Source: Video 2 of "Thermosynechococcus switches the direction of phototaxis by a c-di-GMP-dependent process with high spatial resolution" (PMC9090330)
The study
The authors film live cells of the thermophilic cyanobacterium Thermosynechococcus vulcanus on a glass surface, on a microscope stage heated to 45°C (the normal growth temperature), and test how light of different colours coming from the side affects their behaviour.

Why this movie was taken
It belongs to a series in which wild-type cells receive light from a single-colour LED. Here the LED is blue (peak 450 nm; the text gives 70 µmol per square metre per second for this series), shining from the right side of the movie. The cells are unlabelled and seen in transmitted near-infrared light (about 850 nm), which was checked to have no effect on motility. Single panel, greyscale, 10x objective. The printed clock appears to be minutes:seconds, from -01:00 to 08:56, about 4 s per frame; blue light is turned on at time 0, and a "Blue ON" label is seen in the last frame. Field 750 × 563 µm (about 1.2 µm per pixel); no scale bar.

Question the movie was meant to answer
What do the cells do on the surface before and after blue light is turned on from one side, and when does any change occur?

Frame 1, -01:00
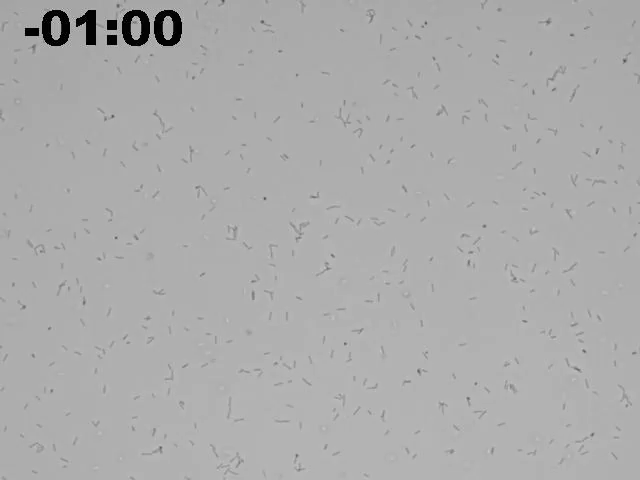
These rods are single cells of *Thermosynechococcus vulcanus*, a photosynthetic cyanobacterium lying on glass at its normal growth temperature, so its metabolism should be able to support movement. It has no flagella. It crawls by twitching: type IV pili extend mainly from the cell poles (PMC12288463), stick to the surface and retract, pulling the cell along. To steer by light, a cell must sense where light comes from and bias which pili are active. In related cyanobacteria, bilin-binding photoreceptors and the second messenger cyclic di-GMP link light colour to pilus activity. Spherical *Synechocystis* cells sense direction by focusing light within the cell (PMC4758948), and rods may do something similar. The experiment asks whether blue light from one side is enough to start movement, stop it or give it a direction.

One minute before the blue light, only near-infrared light reaches the cells, and it was checked not to affect motility. Some 370 lone rods and close pairs are spread over the whole surface, with their long axes at many angles and no shared alignment along the future light axis. Some touch in V-shaped pairs or small clusters, perhaps by chance or held by pili, but fewer than a tenth of the cells' mass is in groups of about four or more rods. A few compact dark spots are probably rods tipped up on one pole. A single frame cannot show whether any cell is moving.

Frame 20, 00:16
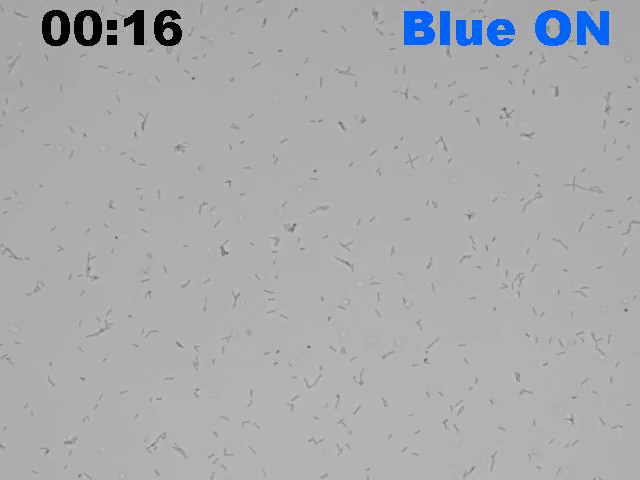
The cells are already crawling before any blue light arrives, so they do not need it to switch on motility. Through the dark minute, most rods change position and angle between views 12 s apart, while about a fifth of the lone rods, some 80, stay fixed along with surface specks, which argues against flow or stage drift. Repeated attachment and retraction of type IV pili probably drives this, powered by respiration or stored energy since no photosynthetic light is present.

Groups form and dissolve within tens of seconds: earlier clusters are gone, and new star- and cross-shaped ones have appeared. Most of these contacts are therefore temporary meetings, perhaps held by pili.

The balance shifts as soon as blue comes on. Lone rods and close pairs, steady at about 370 through the dark minute, fall to about 325 by 00:16, while groups of about four or more rods rise from about 8 to 14. The cells are therefore probably holding on to neighbours more readily, though one onset cannot prove that blue is the cause. They show no shared orientation, halt or obvious drift along the light axis, although a weak directional bias could be missed because individual cells are hard to follow at this spacing.

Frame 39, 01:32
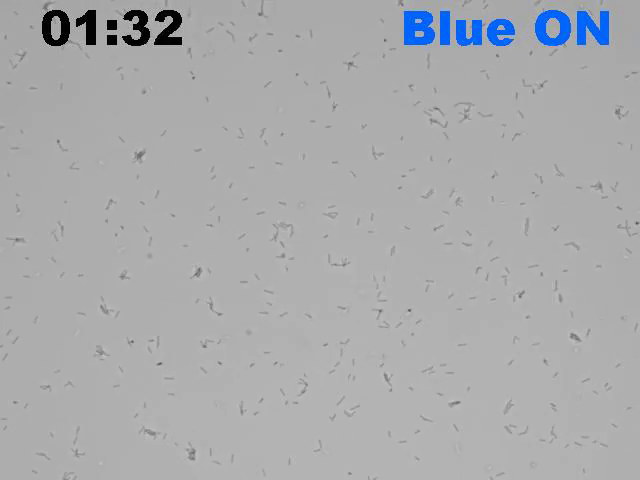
After about a minute and a half of blue light, the cells still crawl without a common heading. Rods change place and angle throughout and point every way, while some 75 lone rods stay in exactly the same spots, so blue light has neither halted twitching nor clearly directed it.

Cell-cell contacts keep turning over. Two neighbouring groups merge into an elongated mass, which then tightens into a compact knot, while a dense cluster near the middle loosens into an open arch of rods without travelling. Another group seems to creep roughly 40 µm, partly away from the lamp, but the others do not share its path. Pili pulling on neighbours as well as glass could explain this.

Joining now outpaces separation. Lone rods and close pairs are down from about 370 in the dark to about 280, and about a fifth of the cell material sits in groups of four or more rods, compared with under a tenth before blue. In this species, the blue-absorbing photoreceptor SesA raises cyclic di-GMP and triggers cellulose-dependent aggregation, but that was tested over 48 h at 31°C (PMC5871770), so it need not explain a change within a minute. Probably blue light is not biasing pili toward one side of the cell, or the bias is too slow or weak to see yet.

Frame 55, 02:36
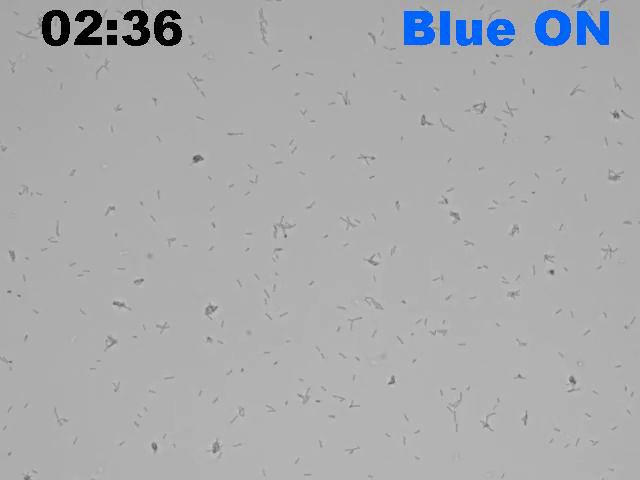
At two and a half minutes of blue light, the cells remain motile but still lack a common heading, and single rods again lie at every angle. Some groups now travel as units. One knot of rods tightens within about 20 s, then crawls roughly 65 µm toward the lamp in the next 45 s, or about 1.5 µm/s. A second knot moves some 30 µm lampward, but two others travel about 45-50 µm mostly across the light axis, so the lampward paths are not good evidence for phototaxis. Fixed surface specks rule out drift.

The arch near the middle folds into a branched cluster in the same place. Rods in a knot are probably held together by pili and matrix, and the group goes where more pili happen to pull on the glass. Knots that last a minute show that not all contacts are brief. Association is still growing: lone rods and close pairs have fallen to about 235, and nearly a third of the cell material is in groups of about four or more rods. That aggregation is real, but whether blue light causes it is not established.

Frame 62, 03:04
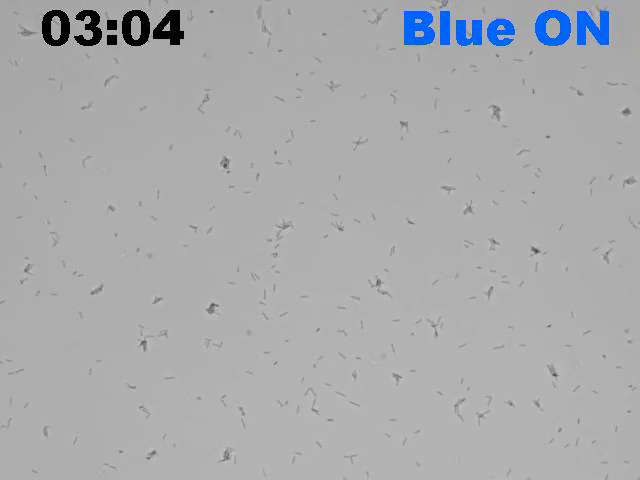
At three minutes of blue light, knots a few tens of µm apart crawl in opposite directions, which is stronger evidence against a shared response to the lamp than the mostly crosswise paths I saw before. Two knots on the side far from the lamp move about 30-40 µm lampward, at roughly 1-1.5 µm/s. Between and around them, one knot stays put and another retreats about 30 µm. Nearer the lamp, several more back away by 20-30 µm while two neighbours gain less than 20 µm lampward. Opposite paths at the same moment also rule out drift.

The knots keep remodelling: some open into rings or loose branches and then re-tighten within 10-20 s, and two adjacent groups join and condense into one. Each rod's pili probably pull on both neighbours and glass, so whichever cells pull hardest would set the heading. About a third of the cell material is now in groups of four or more rods, so the cells gather without steering. Of the roughly 240 lone rods and pairs left, at every angle, about 80 do not move at all.

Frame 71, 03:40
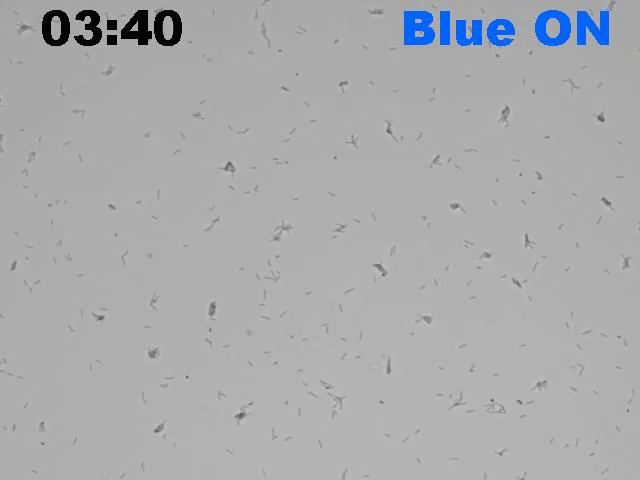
At 3 min 40 s, the cells still crawl without a shared heading, and blue light has not stopped their twitching. On the lamp side, the two knots nearest the light retreat about 26-31 µm and several others by 10-20 µm, yet a neighbour among them advances about 20-25 µm lampward. Farther away, one knot covers roughly 50 µm in 36 s (about 1.4 µm/s), mostly across the light axis, another moves some 30 µm crosswise the opposite way, and two barely move.

More lamp-side groups have now backed off than advanced, as in my last note. This could be a weak avoidance of blue, which some other cyanobacteria show, but the far-side groups do not share it, so chance is as likely.

On the far side, a loose branched group condenses into a compact knot within about 12 s, while another on the lamp side opens into a ring. Pili probably keep re-gripping neighbours, so a knot's heading would reset as its members shift. Lone rods, about 220 counting close pairs, are unaligned, and roughly 80 of them never move, so over a third of them are no longer twitching.

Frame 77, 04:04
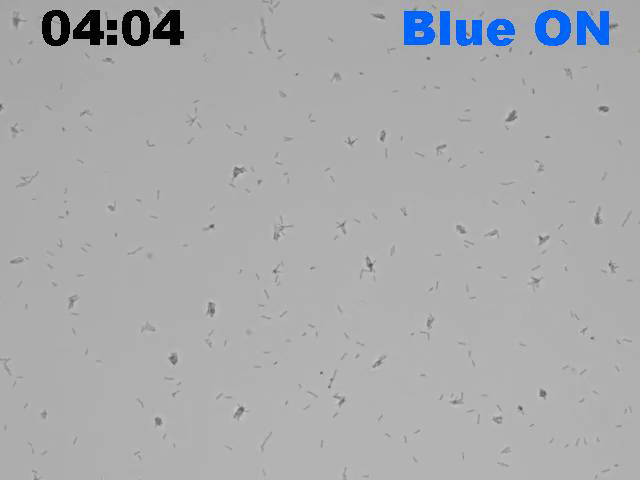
At just past four minutes of blue light, the cells keep twitching with no common heading, and the lamp-side retreat I raised as possible avoidance does not persist. Two knots on that side now advance about 20 µm toward the lamp, while another near them backs off about 10 µm as it moves crosswise and others hardly shift. On the far side, one knot gains some 20-25 µm lampward while another retreats about 30 µm, so chance now looks more likely than weak avoidance.

Two neighbouring knots crawl crosswise, closing from about 70 to 30 µm apart, yet stay separate. Merging probably needs contact, or pili long enough to bridge the gap.

Internal grip keeps changing too: the lamp-side ring collapses into a compact knot, while one of the advancing knots splays into a star. Many rods remain single and unaligned. Blue light therefore permits pilus activity but shows no sign of directing it.

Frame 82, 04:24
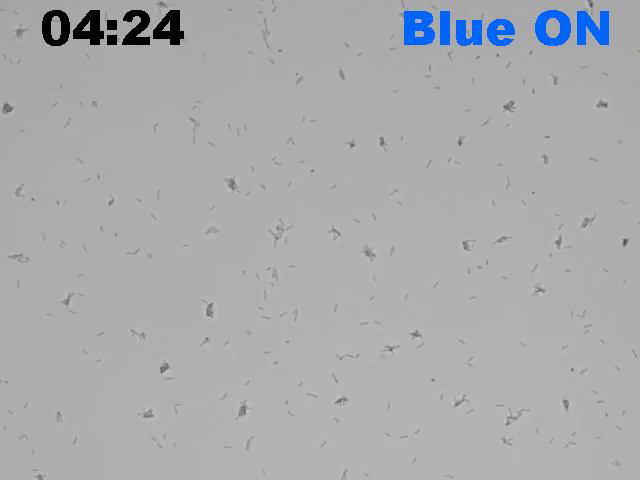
The cells keep pulling on the glass without steering, and over these 20 s knots on the lamp side lean the other way from the retreat I considered earlier. Near the lamp, one knot crawls steadily about 30 µm mostly lampward (roughly 1.5 µm/s) and two others gain about 15-25 µm, but a fourth backs off some 13 µm. Mid-field and far-side groups mostly shift 10-20 µm away or crosswise, and one compact knot stays put. Lamp-side headings that reverse between minutes fit chance better than either attraction or avoidance.

Internal rearrangement accompanies the crawling. A star near the lamp edge tightens into a compact knot while travelling about 30 µm, mostly crosswise. One of the lampward groups stretches into a line, opens into an X, then re-tightens. Rods probably release and re-grip neighbours while other pili haul on the glass, so a group can reshape without halting. Single rods remain numerous and unaligned.

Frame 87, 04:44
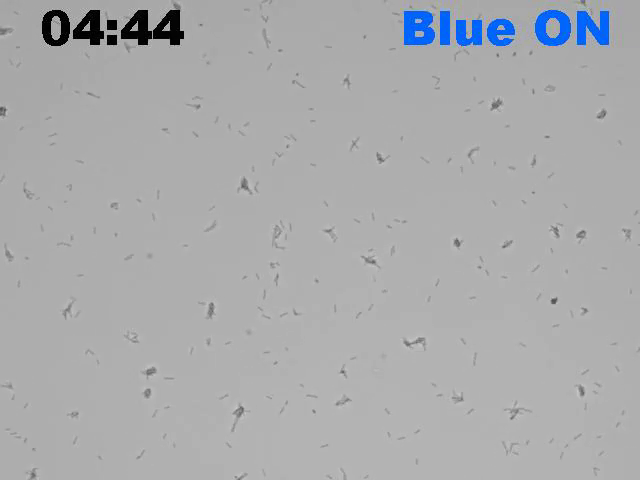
The cells keep twitching without steering, and neighbouring groups again draw together regardless of the lamp. Mid-field, two groups about 30 µm apart make contact within about 8 s and join into a bent chain, largely because the one farther from the lamp crosses the gap. On the far side, two knots close from about 60 to 25 µm but stay separate. Pili reaching between groups could pull them together, although chance encounters would look the same, and a lampward step that ends in a merger is weak evidence of phototaxis.

Headings remain mixed. Near the lamp, two groups advance about 17 µm lampward while also moving crosswise, but two others retreat 12-15 µm and several go mostly crosswise.

Tightness also changes independently in each group: one lampward star condenses into a dense knot, while another knot opens through branched shapes into an arch. Such opposite changes under the same light argue against a synchronous contraction triggered by blue. The gathering itself is nonetheless well advanced: nearly half of the cell material is in groups of four or more rods, and about 195 lone rods and pairs remain, some 75 of them fixed in place.

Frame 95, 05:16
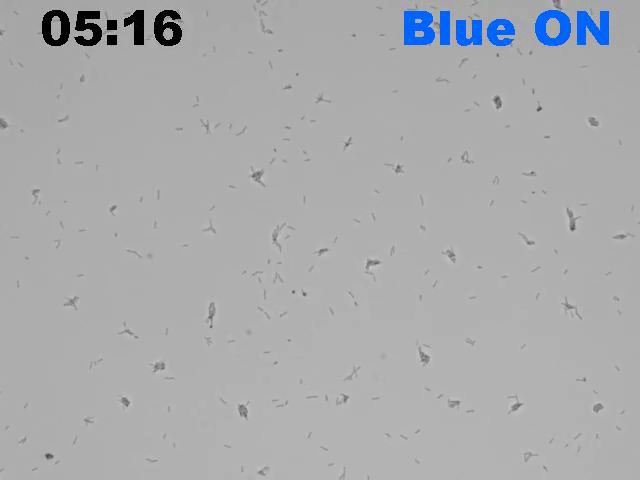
The cells keep crawling without steering, and contacts between groups are both made and lost under the same light. Near the lamp, two knots about 30 µm apart converge and join by 05:12, one stepping lampward and the other away from it. On the far side, the two knots I described closing to 25 µm now part to nearly 60 µm, one retreating about 25 µm and the other advancing about 10 µm. Closeness alone therefore does not lead to capture, which weakens my idea that pili reach across and pull groups together.

Other headings stay mixed: several groups gain 15-25 µm lampward, some also moving crosswise, while a star retreats about 30 µm and others hardly shift.

Packing can change very fast. A dense lamp-side knot splays into long arms within about 4 s and stays open, while the mid-field bent chain condenses in about 15 s. Rods probably release and re-grip neighbours locally. On balance joining wins: about half of the cell material is now in groups of four or more rods, and lone rods and pairs are down to about 180. Blue light still shows no directing effect, while the gathering continues under it.

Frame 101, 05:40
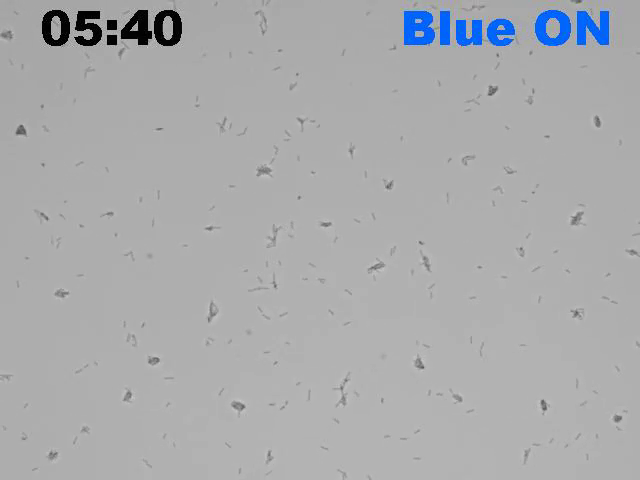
The cells keep twitching without steering, now with roughly balanced moves toward and away from the lamp. Near the lamp, one knot advances steadily about 33 µm lampward (1.4 µm/s) and a neighbour gains some 23 µm. A third group stays almost in place for 12 s, then retreats about 25 µm in the next 12 s while stretching into a chain. Further back, a small group travels about 30 µm almost straight across the light axis. The stall-then-run probably reflects a shift in which members' pili grip the glass, rather than a response to light that has stayed on.

Small associations still turn over: a loose trio of rods separates within about 4 s, while two mid-field groups appear to link into a branched chain. One of the freed rods seems to shorten to a dark dot, then lie flat again 4 s later, supporting my guess that such dots are rods tipped onto a pole. In this species rods are known to walk upright on one pole (PMC12288463). Despite the turnover, about half of the cell material stays in groups of four or more rods. Of the roughly 170 lone rods and pairs left, almost half do not move.

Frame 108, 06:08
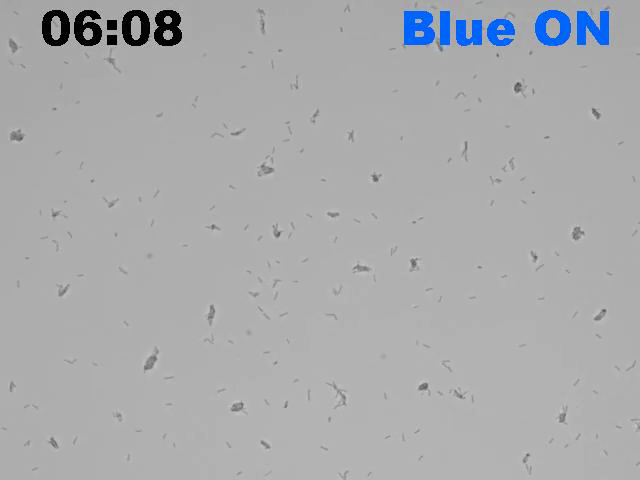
After six minutes of blue light, the cells still twitch without a common heading. On the lamp side, five groups gain about 15-30 µm lampward, but others there move mostly crosswise. Three mid-field groups retreat about 15 µm, and several knots farther back stay put. A real attraction should reach all of them, so this lampward lean is more likely chance, as in earlier swings. One far-side knot gains some 12 µm lampward, then gives back about 18 µm within the same half minute, under unchanged light.

Also on the far side, a small knot approaches a nearly stationary neighbour, closing from about 50 to 20 µm in 8 s, and has joined it by 05:56. They stay together as one elongated mass. At roughly 3-4 µm/s, this exceeds the knot speeds I gave before. Its own pili could be hauling on the glass, or bridging pili could be adding pull. A mid-field branched cluster also condenses. Mergers like these now mostly enlarge existing groups, whose number holds near 25 while lone rods and pairs slowly drop to about 165.

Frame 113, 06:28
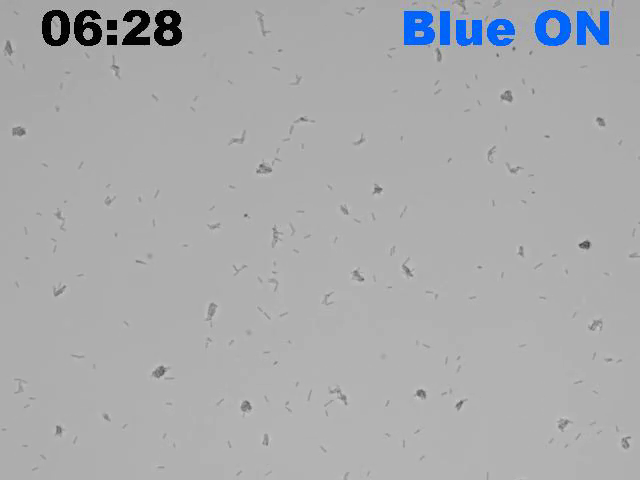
The cells keep twitching without steering, and the lampward lean of the last half minute does not hold. On the lamp side, two knots retreat about 15 µm, and others move mostly crosswise. One loose group there does crawl steadily some 30 µm lampward (1.4 µm/s), while two compact far-side knots gain only about 10 µm and others stay put. This mixture under constant light again fits chance better than phototaxis.

Two small lamp-side groups near that advancing group join into a V within about 12 s. An elongated far-side mass, probably the recent merger, rounds into a compact knot, so joined cells can apparently draw in tighter after contact. A broad, lobed knot near the lamp also condenses within about 4 s, while a nearby compact one splays into branches. Such opposite changes under the same lamp suggest local pulling and releasing among rods, probably through pili, rather than a signal that tightens all knots at once. More than half of the cell material is now in groups of four or more rods, and about half of the remaining lone rods do not move.

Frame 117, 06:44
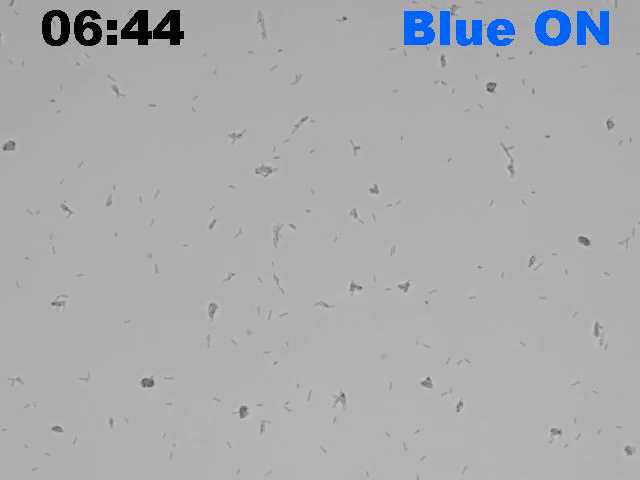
The cells keep twitching without steering, and headings now lean slightly away from the lamp or across its axis. One lamp-side knot and the leftmost far-side knot each travel about 20 µm, partly away from the light. Yet a knot near the lamp gains about 11 µm toward it, and several others barely move, so this again looks like chance.

One far-side knot holds its place for about 8 s, then pulls some 23 µm, partly away from the lamp and partly crosswise, in the next 8 s (nearly 3 µm/s). A rod lying next to it stays put, so this is self-driven crawling, and being close did not tie that rod to the group. Probably enough of the knot's pili began retracting in one direction.

On the lamp side, a crescent and its neighbour join into a chain within about 8 s, while mid-field a C-shaped group unfolds into a line as a nearby loose one tightens. Links still form and rearrange locally, and the net result is slow gathering: about 150 lone rods and pairs are left, and half of those are fixed in place.

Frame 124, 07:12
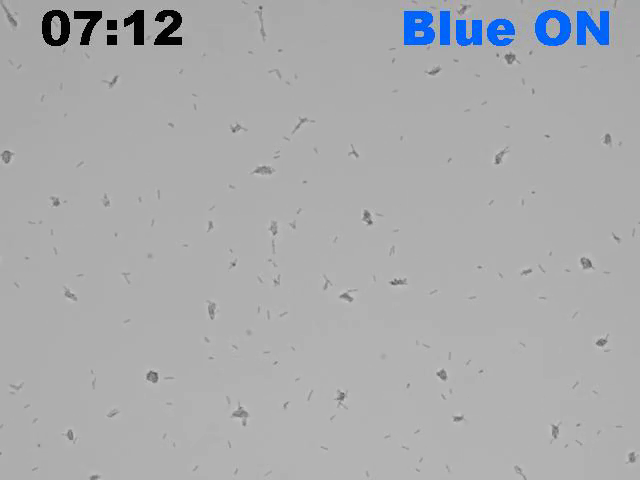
The cells keep twitching without steering. Many moves over these 28 s run mainly across the light axis: one compact lamp-side knot travels about 26 µm almost straight crosswise, and another covers some 40 µm (1.4 µm/s), mostly crosswise with a lampward part. A few far-side groups gain about 13-15 µm lampward while another retreats about 10 µm, and one knot stays put. On the lamp side, one knot advances nearly 30 µm toward the light in 20 s, then gives back about 10 µm within the last 8 s. A reversal under unchanged light again suggests that its members' pulls are shifting, not that the light is guiding it.

Mid-field, two groups about 37 µm apart converge from both sides, lie side by side by 06:52, have joined by 07:00, then tighten. The lamp-side chain formed in the previous interval also draws up into a compact group, another case of joined rods tightening after contact, probably by pilus retraction between neighbours. About three fifths of the cell material is now in groups of four or more rods. Some 140 lone rods and pairs remain unaligned, and more than half of these do not move, so most cells that still crawl now do so in groups.

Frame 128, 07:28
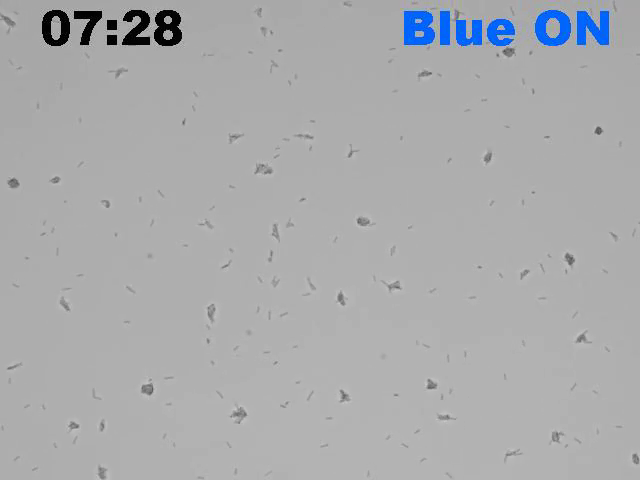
The cells keep twitching, and the lamp-side knots now lean more consistently away from the light than before. At least six retreat about 10-22 µm, while two near the lamp edge gain under 5 µm and one moves mostly crosswise. Fixed surface specks rule out drift. The retreats are staggered: one knot holds for about 8 s, then backs off some 20 µm in 8 s, whereas another makes most of its retreat in the first 8 s. This could be weak avoidance, but previous leans reversed and far-side groups do not share it, so it needs to persist to count as phototaxis.

Two far-side knots travel crosswise in opposite directions, about 30 and 26 µm, probably each hauled by its own members' pili. The first barely moves until 07:20. Packing also stays local: one lamp-side knot tightens while another splays into a star, and a far-side trio opens into an X, then draws into a line. Many single rods remain unaligned.

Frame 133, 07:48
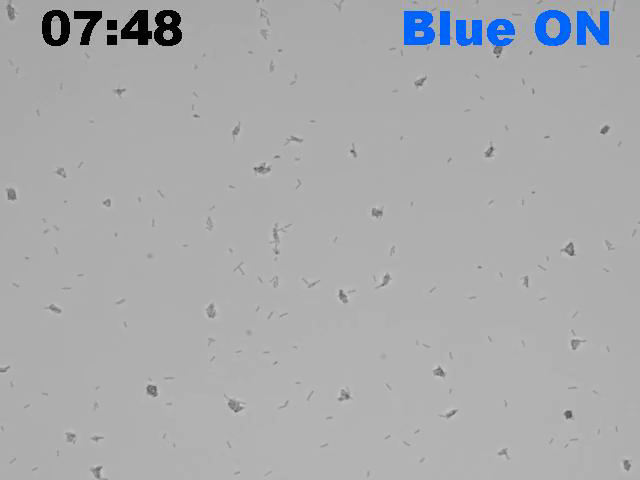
The cells keep twitching without steering, and the shared lamp-side retreat of the last interval does not persist. There, four groups still back off about 8-12 µm, but three others gain roughly 7-13 µm lampward and several move crosswise. In mid-field, one knot advances about 16 µm lampward. On the far side, one group retreats some 13 µm while another goes about 22 µm straight across the light axis. Persistence was my test for weak avoidance, and the cells fail it.

One lamp-side knot shows how a heading is set and lost. It crawls about 14 µm crosswise in 8 s, turns partly lampward over the next 8 s as its loose rods pack into a dense cluster, then halts. Constant light cannot easily explain that turn, so a change in which rods' pili grip the glass is more likely.

Mid-field, three small neighbouring groups appear to link into a branched chain, while a farther group opens into an X. Gathering has nearly stalled, with the share of cells in groups little changed over this interval at about three fifths. Some 80 of the roughly 135 lone rods and pairs left are immobile, so few motile rods remain to be picked up.

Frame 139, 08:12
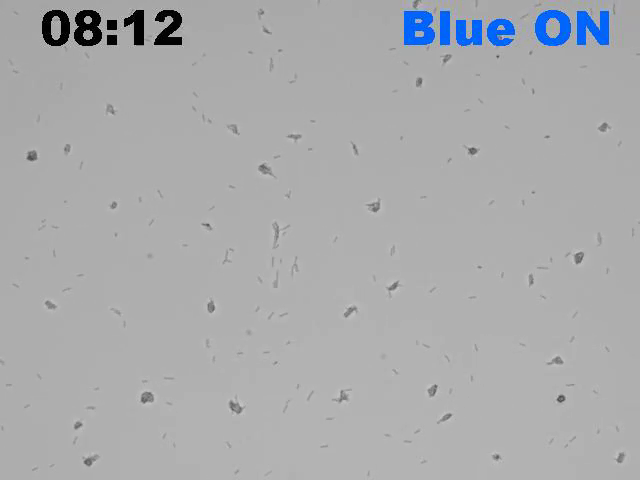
The cells keep twitching without steering. On the lamp side, two groups retreat about 21-24 µm while two gain some 10-12 µm lampward, and others move crosswise or stay put. One of the retreating groups first steps about 8 µm toward the light, pauses, then packs tighter as it backs off roughly 30 µm over 16 s and splays again. A reversal under constant light again suggests changing pilus grip rather than guidance.

At the edge farthest from the lamp, a compact knot holds for about 4 s, then crawls some 50 µm in 20 s (about 2.6 µm/s), mostly crosswise with a lampward part. Tight packing therefore does not prevent fast travel, probably because enough rods on its margin still reach the glass.

Also on the far side, a small group joins a knot about 40 µm away by 08:04. In contrast, the mid-field chain stretches crosswise, then separates into shorter pieces. Joining and breaking now roughly balance: the share of the cells in groups stays near three fifths, and lone rods and pairs near 135, mostly immobile.

